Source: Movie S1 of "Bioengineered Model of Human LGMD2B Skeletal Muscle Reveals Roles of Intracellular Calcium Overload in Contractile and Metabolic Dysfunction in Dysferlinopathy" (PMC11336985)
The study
The authors turn human induced pluripotent stem cells from healthy donors and from patients with limb girdle muscular dystrophy 2B (LGMD2B, loss of the protein dysferlin) into muscle progenitors, grow them into 3D engineered muscle tissues ("myobundles") in a fibrin/Matrigel gel, and compare their function.

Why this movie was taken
It is part of the basic functional comparison of the two tissue types. Left panel, labelled HLT: a healthy myobundle; right panel, labelled LGMD2B: a patient-derived myobundle; both about 2 weeks old. Tissues were loaded with the calcium dye Fluo-8 AM (brighter when calcium rises), and calcium transients were induced electrically in warmed Tyrode's solution with blebbistatin. Imaging was at x4 with a high-speed EMCCD camera. The blue display is probably an intensity colour scale, but no key is given. The donor lines, stimulation pattern in this clip, frame interval, playback speed and scale are not stated.

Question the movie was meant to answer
How does the calcium signal during electrical stimulation compare between healthy and LGMD2B myobundles?

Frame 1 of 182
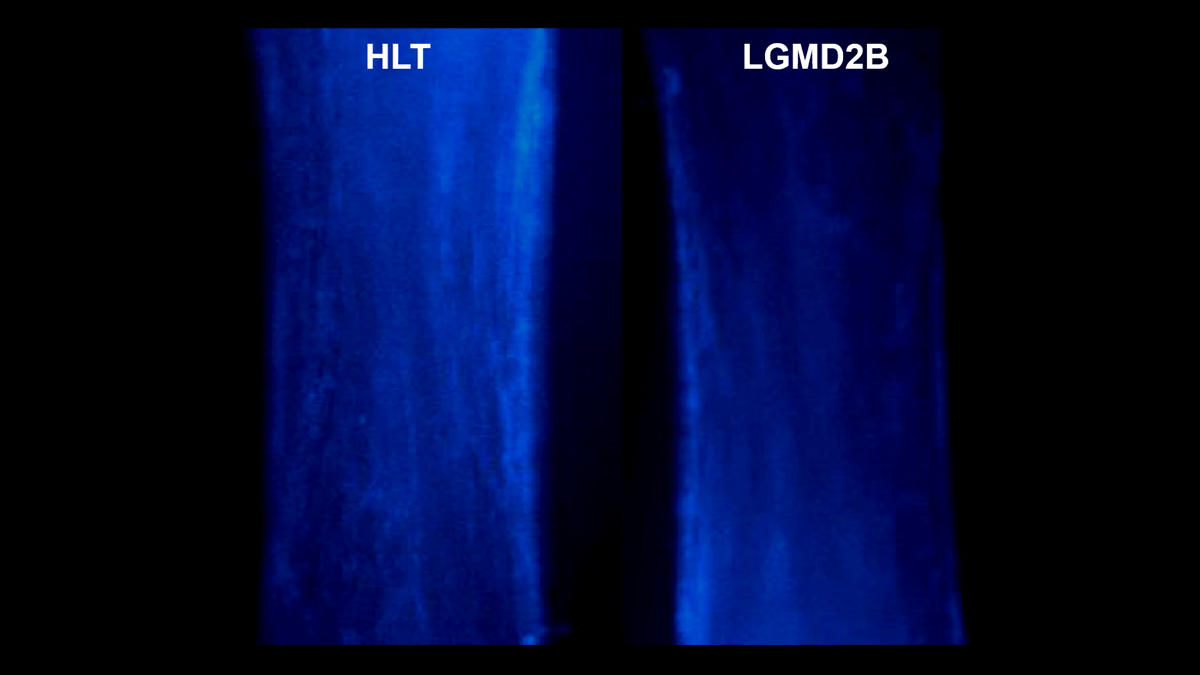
Each myobundle is a cable of human muscle fibres, fused from iPSC-derived progenitors and aligned along the tissue's long axis; the faint lengthwise streaks of Fluo-8 in both tissues fit that arrangement. In skeletal muscle generally, an electrical pulse depolarises the fibre membrane, the voltage sensor Cav1.2's skeletal relative Cav1.1 opens ryanodine receptors in the sarcoplasmic reticulum, and stored calcium floods the cytosol within milliseconds. SERCA pumps then return it to the store. Blebbistatin blocks myosin, so calcium can rise without the force and movement that would normally follow. Dysferlin is best known for membrane repair, but it also sits at T-tubules, where other work links its loss to unstable calcium release. The experiment therefore asks whether patient fibres can still mount a full release when stimulated.

Both tissues are probably at rest now, with low, uneven Fluo-8 signal and no tissue-wide flash. The healthy bundle is somewhat brighter, especially along one edge, while the LGMD2B bundle is dim apart from one margin and one end. That need not mean different resting calcium: Fluo-8 is a single-wavelength dye, so loading, tissue thickness and fibre density also set its baseline. The rise above each tissue's own baseline will be more informative.

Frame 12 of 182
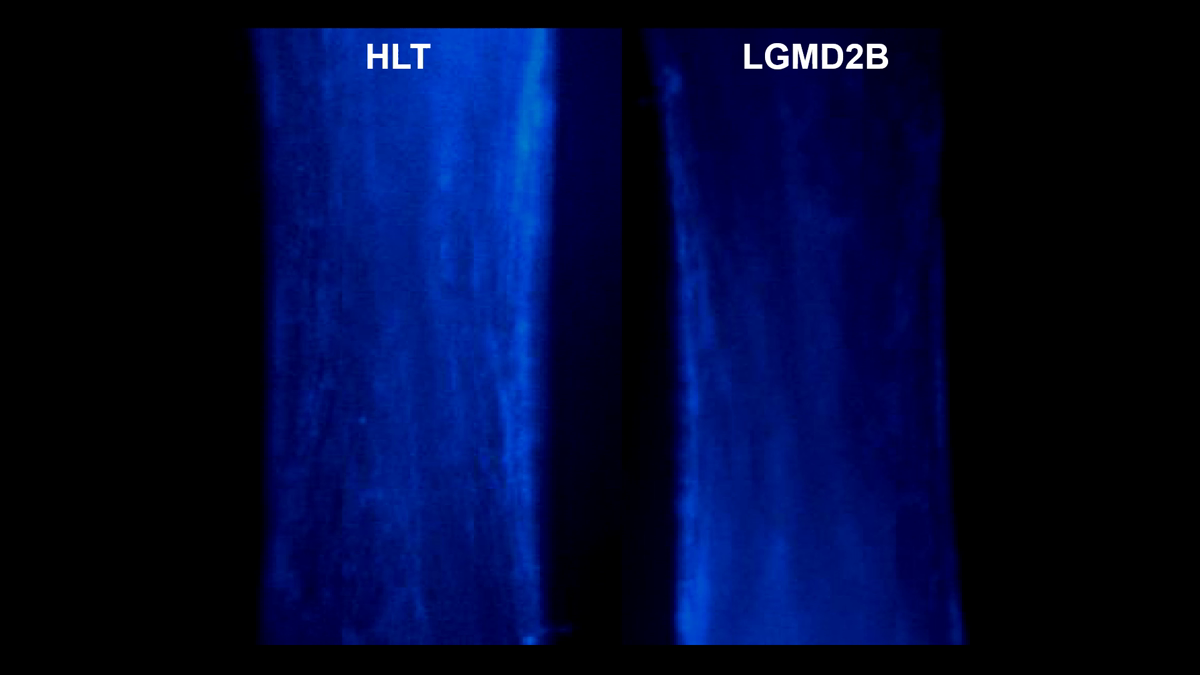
Both myobundles are still at rest: Fluo-8 stays at its starting level along the fibres, and neither tissue shows a rise that spreads or persists. The brighter healthy margin and the brighter end of the patient bundle keep their places, so these patterns are fixed features such as dye loading or tissue thickness rather than passing release events. This supports reading the first frame as baseline.

In resting muscle generally, ryanodine receptors stay mostly closed while SERCA offsets the small leak from the store, and that balance probably holds here. The LGMD2B fibres show no spontaneous tissue-wide release or slow climb in calcium over this stretch. That does not rule out a leak caused by dysferlin loss, because sparks or small local releases would be too faint or brief to resolve at x4, and a steadily raised resting level cannot be read from uncalibrated Fluo-8.

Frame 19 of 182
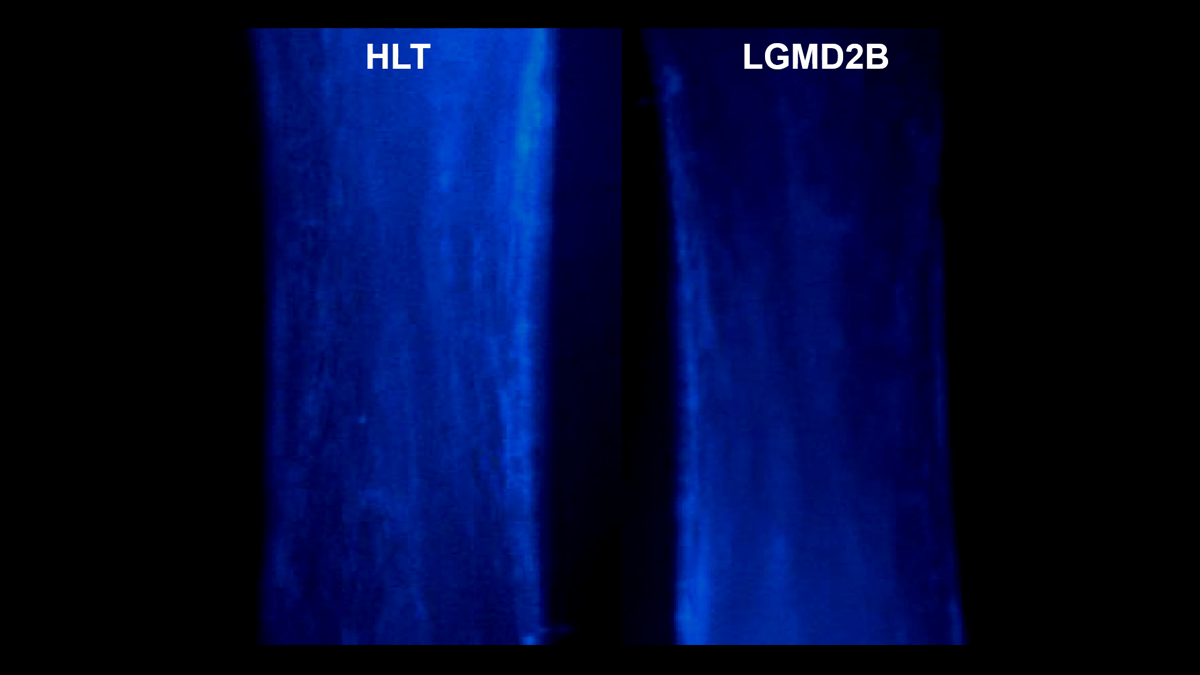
Both myobundles remain at rest. Fluo-8 along the fibres stays within frame-to-frame flicker, with no rise in either the healthy or the LGMD2B tissue, so no visible tissue-wide calcium release has been triggered. Either the stimulus has not yet arrived or it has not produced a response large enough to see; the clip carries no stimulus marker to separate these.

A small bright spot within the healthy bundle stays in the same place at about the same intensity. It is probably a dye-rich cell or trapped dye rather than a release event, which would be expected to rise and decay. The fibres and tissue edges also hold still, but this does not yet test the blebbistatin block, because resting muscle would not shorten anyway. The steady baseline gives each tissue its own reference for a later transient, and says nothing yet about how dysferlin loss affects evoked release.

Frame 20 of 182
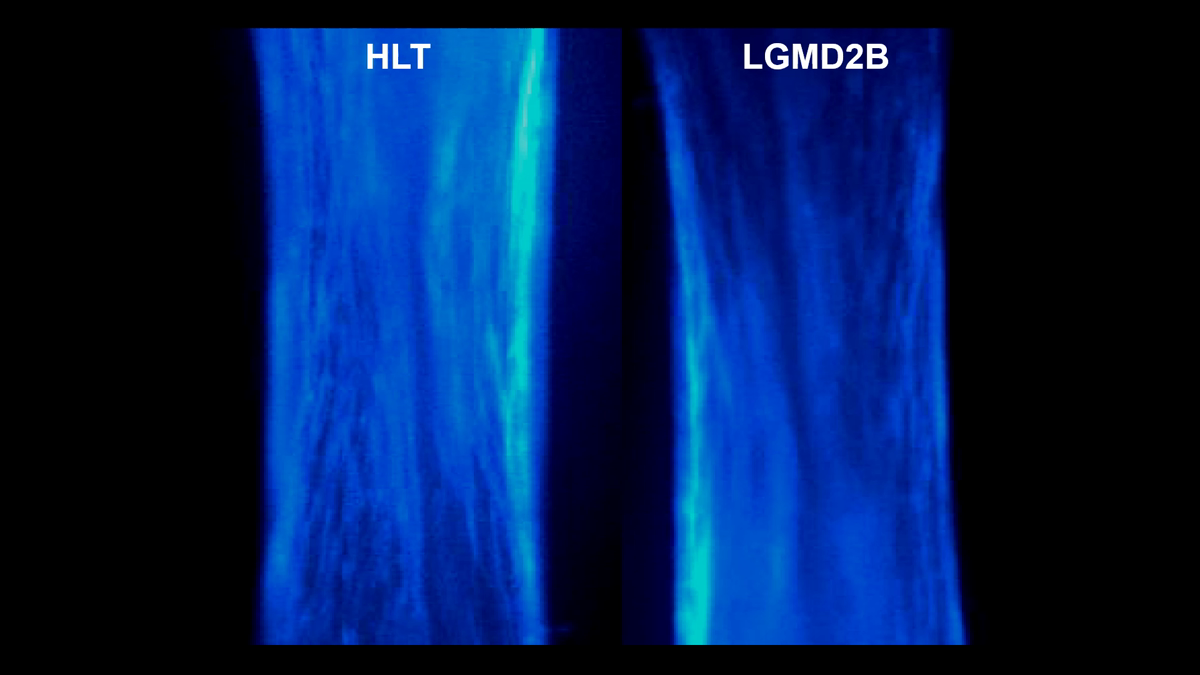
The fibres of both myobundles have now released calcium: Fluo-8 jumps along the length of each tissue within a single frame step, far beyond the earlier flicker. No front sweeps from one end, so the electrical pulse probably excited fibres throughout almost together, with Cav1.1 opening ryanodine receptors in the sarcoplasmic reticulum. The patient fibres therefore still couple excitation to release without dysferlin.

Individual fibres now stand out as long bright strands beside darker ones, notably in the lower healthy bundle and the upper patient bundle. The dark strands may be immature or unexcited fibres, non-muscle cells, or poorly loaded regions. The strongest signal follows margins that were already bright, so dye load or fibre density probably shapes it too.

The healthy bundle looks brighter overall, but it started brighter. Judged against its own resting level, the patient bundle rises by at least as large a fraction, as far as an unkeyed intensity scale allows, so this first step shows no deficit in release. It may not be the peak. The fibres have not yet shifted along the tissue, which fits blebbistatin blocking myosin but could also mean that contraction simply lags calcium.

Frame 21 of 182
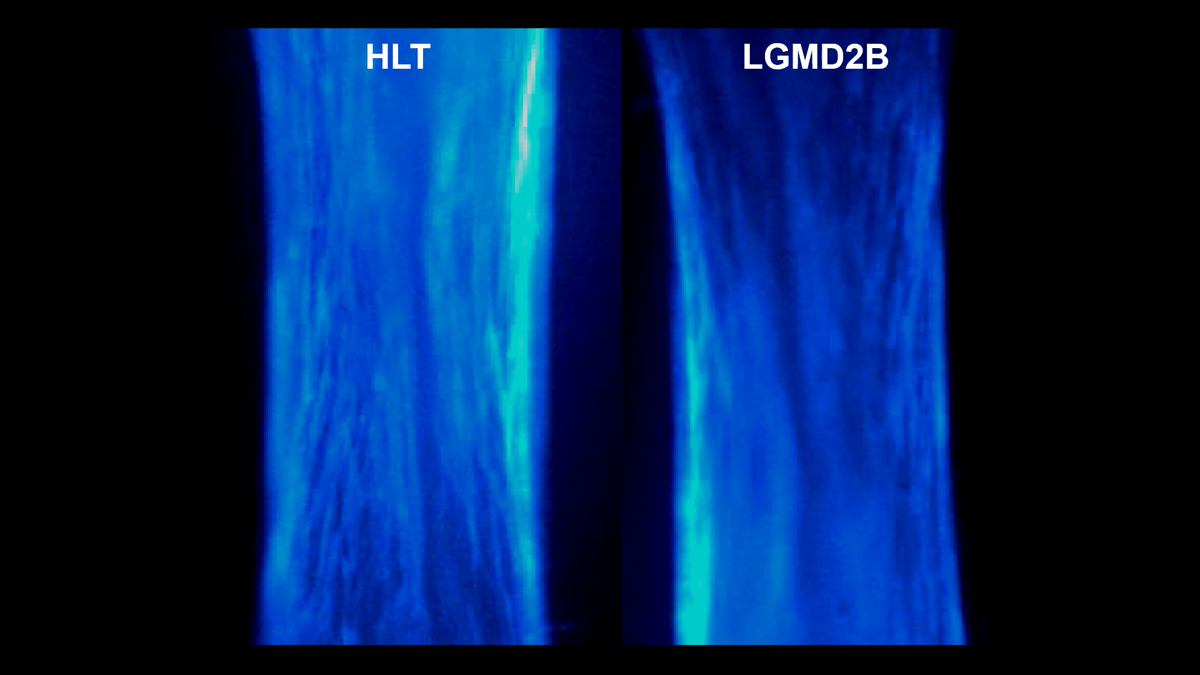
Calcium is still rising in both myobundles, but by much less than in the previous step: this step adds roughly a fifth as much Fluo-8 as the jump in the healthy fibres and about a sixth as much in the patient fibres. Release therefore now only modestly outpaces removal by SERCA and cytosolic buffers. The gain is spread through both tissues. In the healthy bundle it is strongest along the already bright margin, where a thin strand reaches a new, higher level, and fibres on the opposite side also brighten. In the LGMD2B bundle the margins, the strands beside them and the dim upper core all gain.

The rise spans at least two frames and need not mean that the store empties. The slower second step could reflect continuing release, slightly staggered fibres, Fluo-8 binding kinetics or another pulse in a train. The patient fibres have followed the same course as the healthy ones, so nothing here marks slower or weaker release without dysferlin, although unequal baselines and dye loading prevent a firm comparison. The tissue edges and the strands inside them have barely moved despite the raised calcium, consistent with blebbistatin's block of myosin or with a contraction too slow to show yet.

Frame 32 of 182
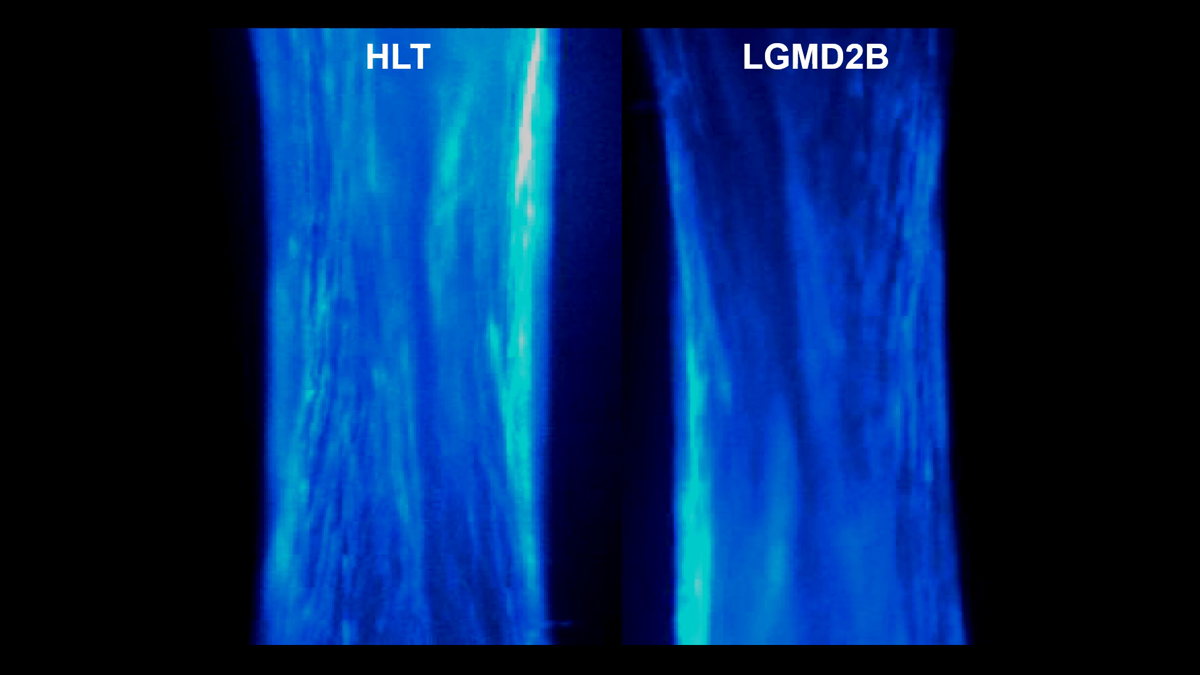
Calcium stays high in both myobundles instead of falling back after the first jump, and most fibres still gain a little Fluo-8, so release probably still slightly exceeds SERCA uptake. A stimulus train that keeps reopening ryanodine receptors could hold this level. A small ripple, roughly every three frames and stronger than the resting flicker, runs in step through each whole tissue. That is what separate pulses in a train would give, though lamp flicker is not excluded.

The healthy fibres gain signal in most places: the brightest margin strand lengthens and strands inside the bundle stand out more. Most LGMD2B fibres gain too, but one patch of the upper core, beside the bright margin, loses about a third of its rise over these eleven frames while neighbouring strands hold or brighten. Release may be failing there, for lack of dysferlin or from uneven maturity or excitation, but fibres moving out of the focal plane could look the same.

Movement is a real possibility, because the fibres are sliding slowly along the tissue axis, by about 1% of the visible length in the healthy bundle and about 0.3% in the patient bundle, even though the outer edges hardly change. The slide lags calcium, so blebbistatin has probably left some myosin able to pull, or an unseen part of the bundle is shortening.

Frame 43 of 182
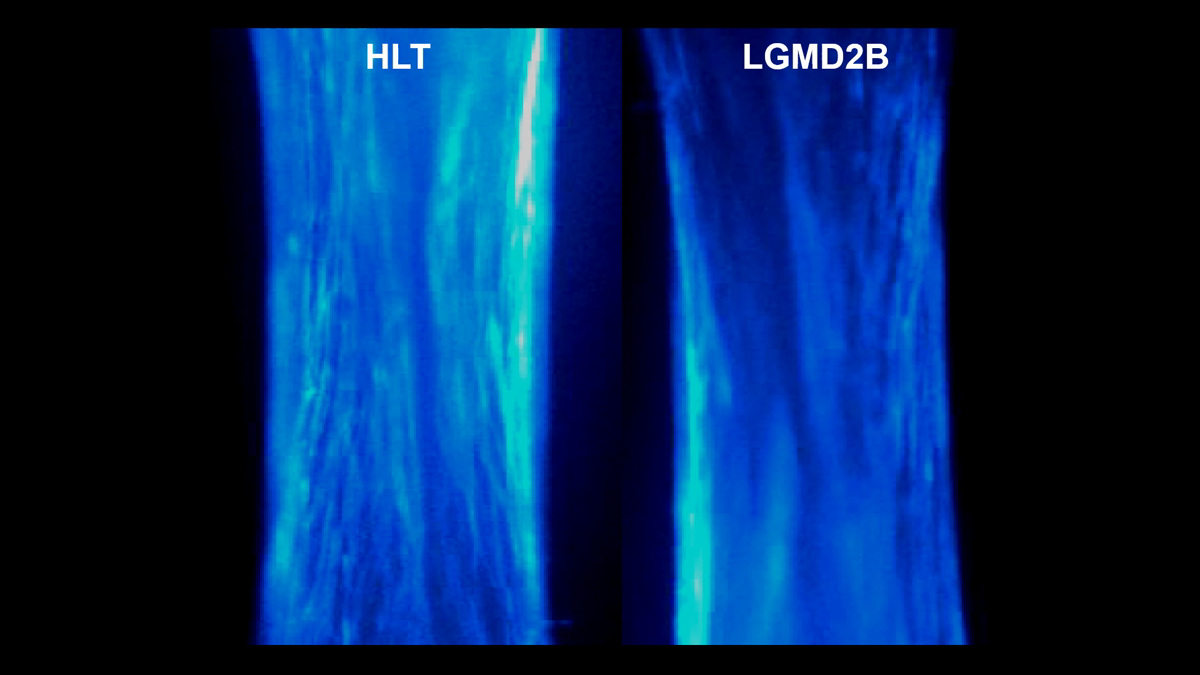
Both myobundles hold their raised calcium, and Fluo-8 even creeps up by a few per cent of its rise in the healthy and the LGMD2B fibres alike. Neither tissue shows any decay more than 20 frames after a rise that was mostly complete within two frames. This favours a stimulus train that keeps reopening ryanodine receptors over a single slowly decaying transient, although the brightest healthy strand sits at the top of the display scale, so its own changes are hidden.

In the patient bundle the bright margin, a small hot spot on it, the central strand and the fine strands of the far margin all gain slightly. The patch of upper core that dimmed earlier stays close to its reduced level. Dysferlin-deficient fibres therefore keep up their release across this stretch, with no sign that their stores are running down faster than those of healthy fibres. A steady rise also argues against noticeable dye bleaching.

The fibres remain displaced along the tissue axis and the healthy ones have slid a little further, so slow residual shortening probably continues despite blebbistatin.

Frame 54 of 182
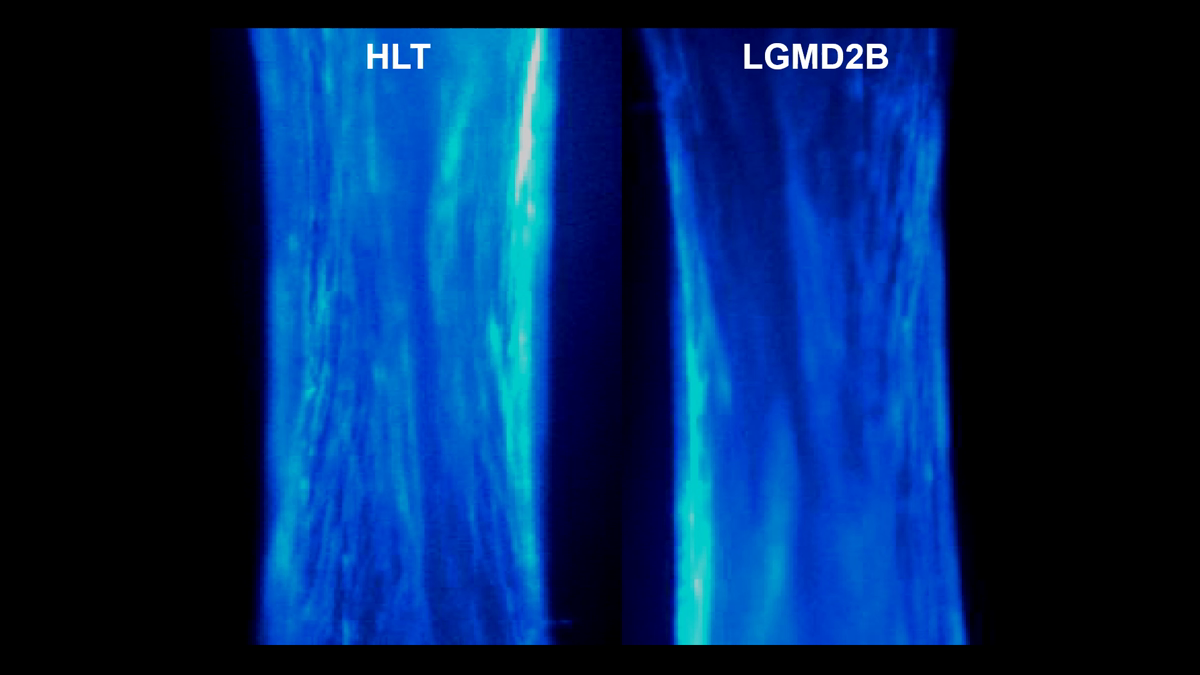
The healthy fibres have just begun to lose calcium, while the LGMD2B fibres still hold theirs. Healthy Fluo-8 stays at its plateau for most of this interval and then turns down over the last two frames: the brightest margin strand thins, small hot spots farther along it fade, and the whole tissue dims by several per cent of its rise. That drop is well beyond flicker and occurs in every part of the bundle together, so release has probably weakened or stopped throughout. The LGMD2B margin, central strand and core keep a slight upward creep to the end of the interval.

A tissue-wide fall starting this abruptly looks more like the end of a stimulus train, with SERCA no longer opposed, than like gradual store depletion or bleaching. The patient tissue's longer hold could mean that its fibres sustain release a little longer, but the two panels are probably separate recordings and their stimuli need not end on exactly the same frame. Neither reading supports early failure of release without dysferlin.

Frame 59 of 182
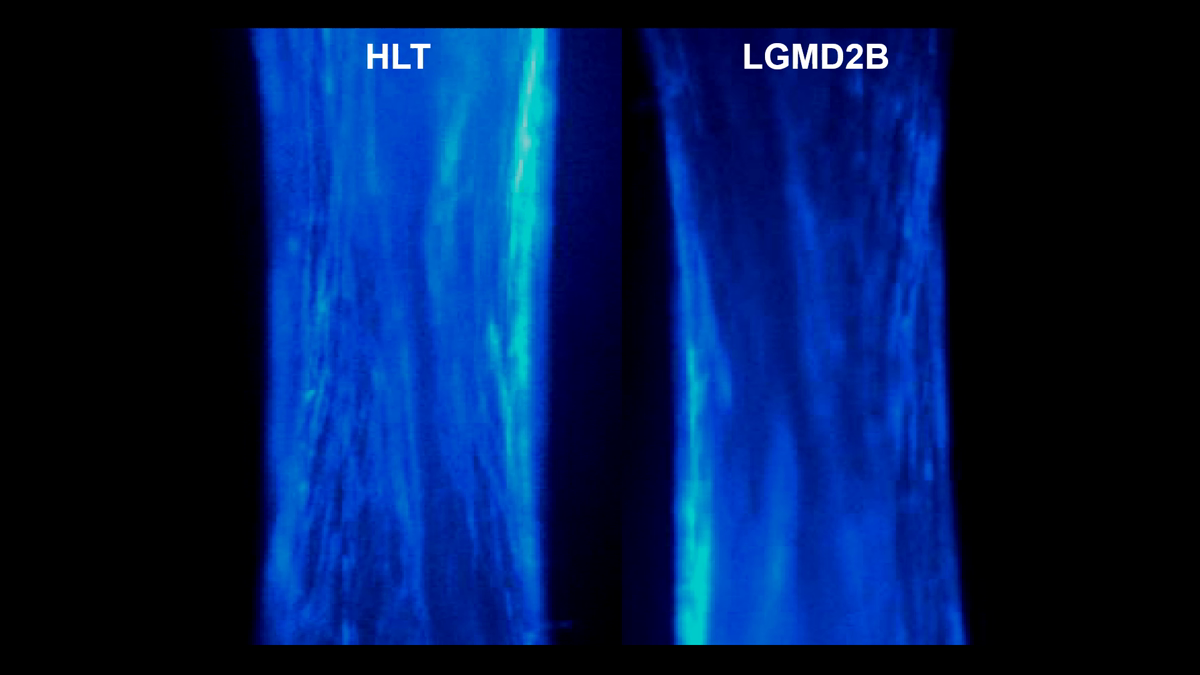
Both myobundles are now clearing calcium: Fluo-8 falls step by step in fibres throughout each tissue, much more slowly than it rose. The healthy fibres continue the fall already under way, and the LGMD2B fibres join about two frames later; each tissue gives up roughly a quarter to a third of its rise over these five frames. The likeliest cause is that the stimulus trains have ended, so ryanodine receptors close and SERCA pumps calcium back into the store with release no longer opposing it. Pump-limited removal would explain a decay slower than the onset, although calcium unbinding from buffers and dye also contributes.

The healthy margin strand shrinks to a thin remnant, and the LGMD2B margin loses its hot spot and narrows while its core darkens. The dysferlin-deficient fibres can therefore also remove calcium, and at first they do so at least as fast as the healthy ones. The fall begins abruptly and involves whole tissues, which argues against bleaching or gradual store depletion. Fibres in both bundles slide back along the axis as calcium falls, as expected if a small calcium-dependent pull had survived blebbistatin. Neither decay is complete.

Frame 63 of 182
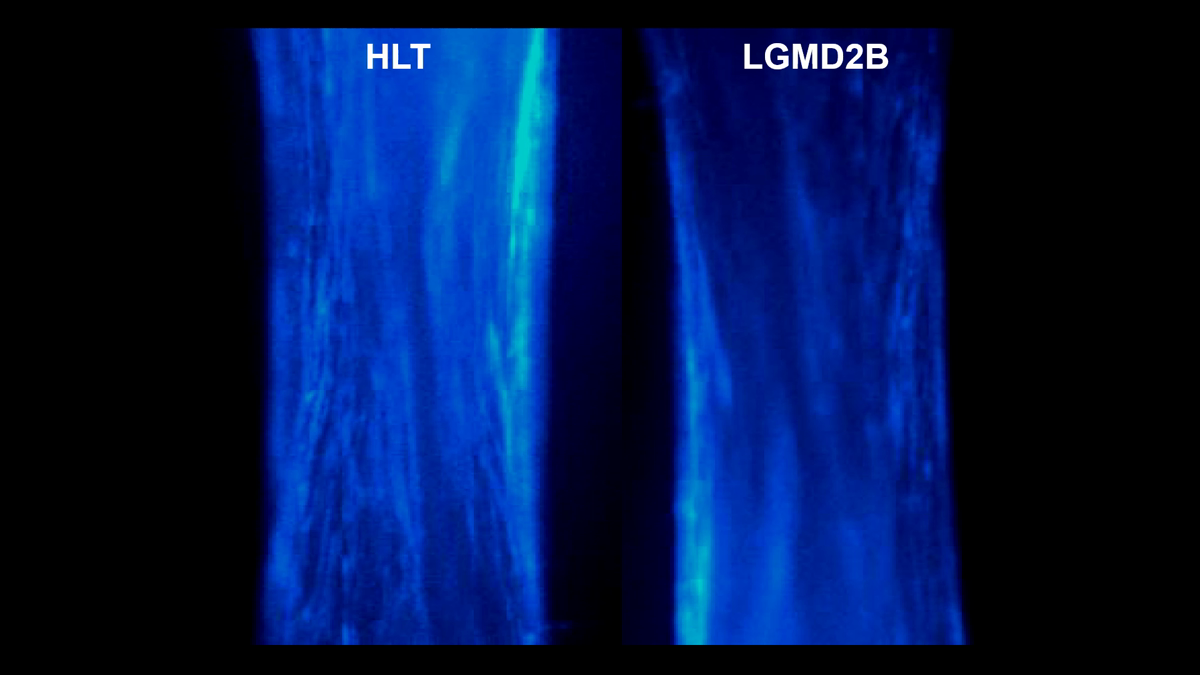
Fibres in both myobundles keep clearing calcium, and no new release interrupts the fall, which strengthens the reading that the stimulus train has ended. Fluo-8 drops in small steps from frame to frame: the last of the brightest healthy margin strand disappears, and the LGMD2B margin and the central strand beside it dim while the core darkens further. Each region fades in place, with no front retreating along the fibres, as expected if SERCA pumps spread along each fibre's sarcoplasmic reticulum take calcium up locally.

The strands that were brightest at the plateau remain the brightest, so the tissues are probably returning to their uneven resting patterns. The dysferlin-deficient fibres show no obvious rebound or stalled clearance so far. A slower or incomplete recovery could still appear later, once both tissues can be judged against their own baselines.

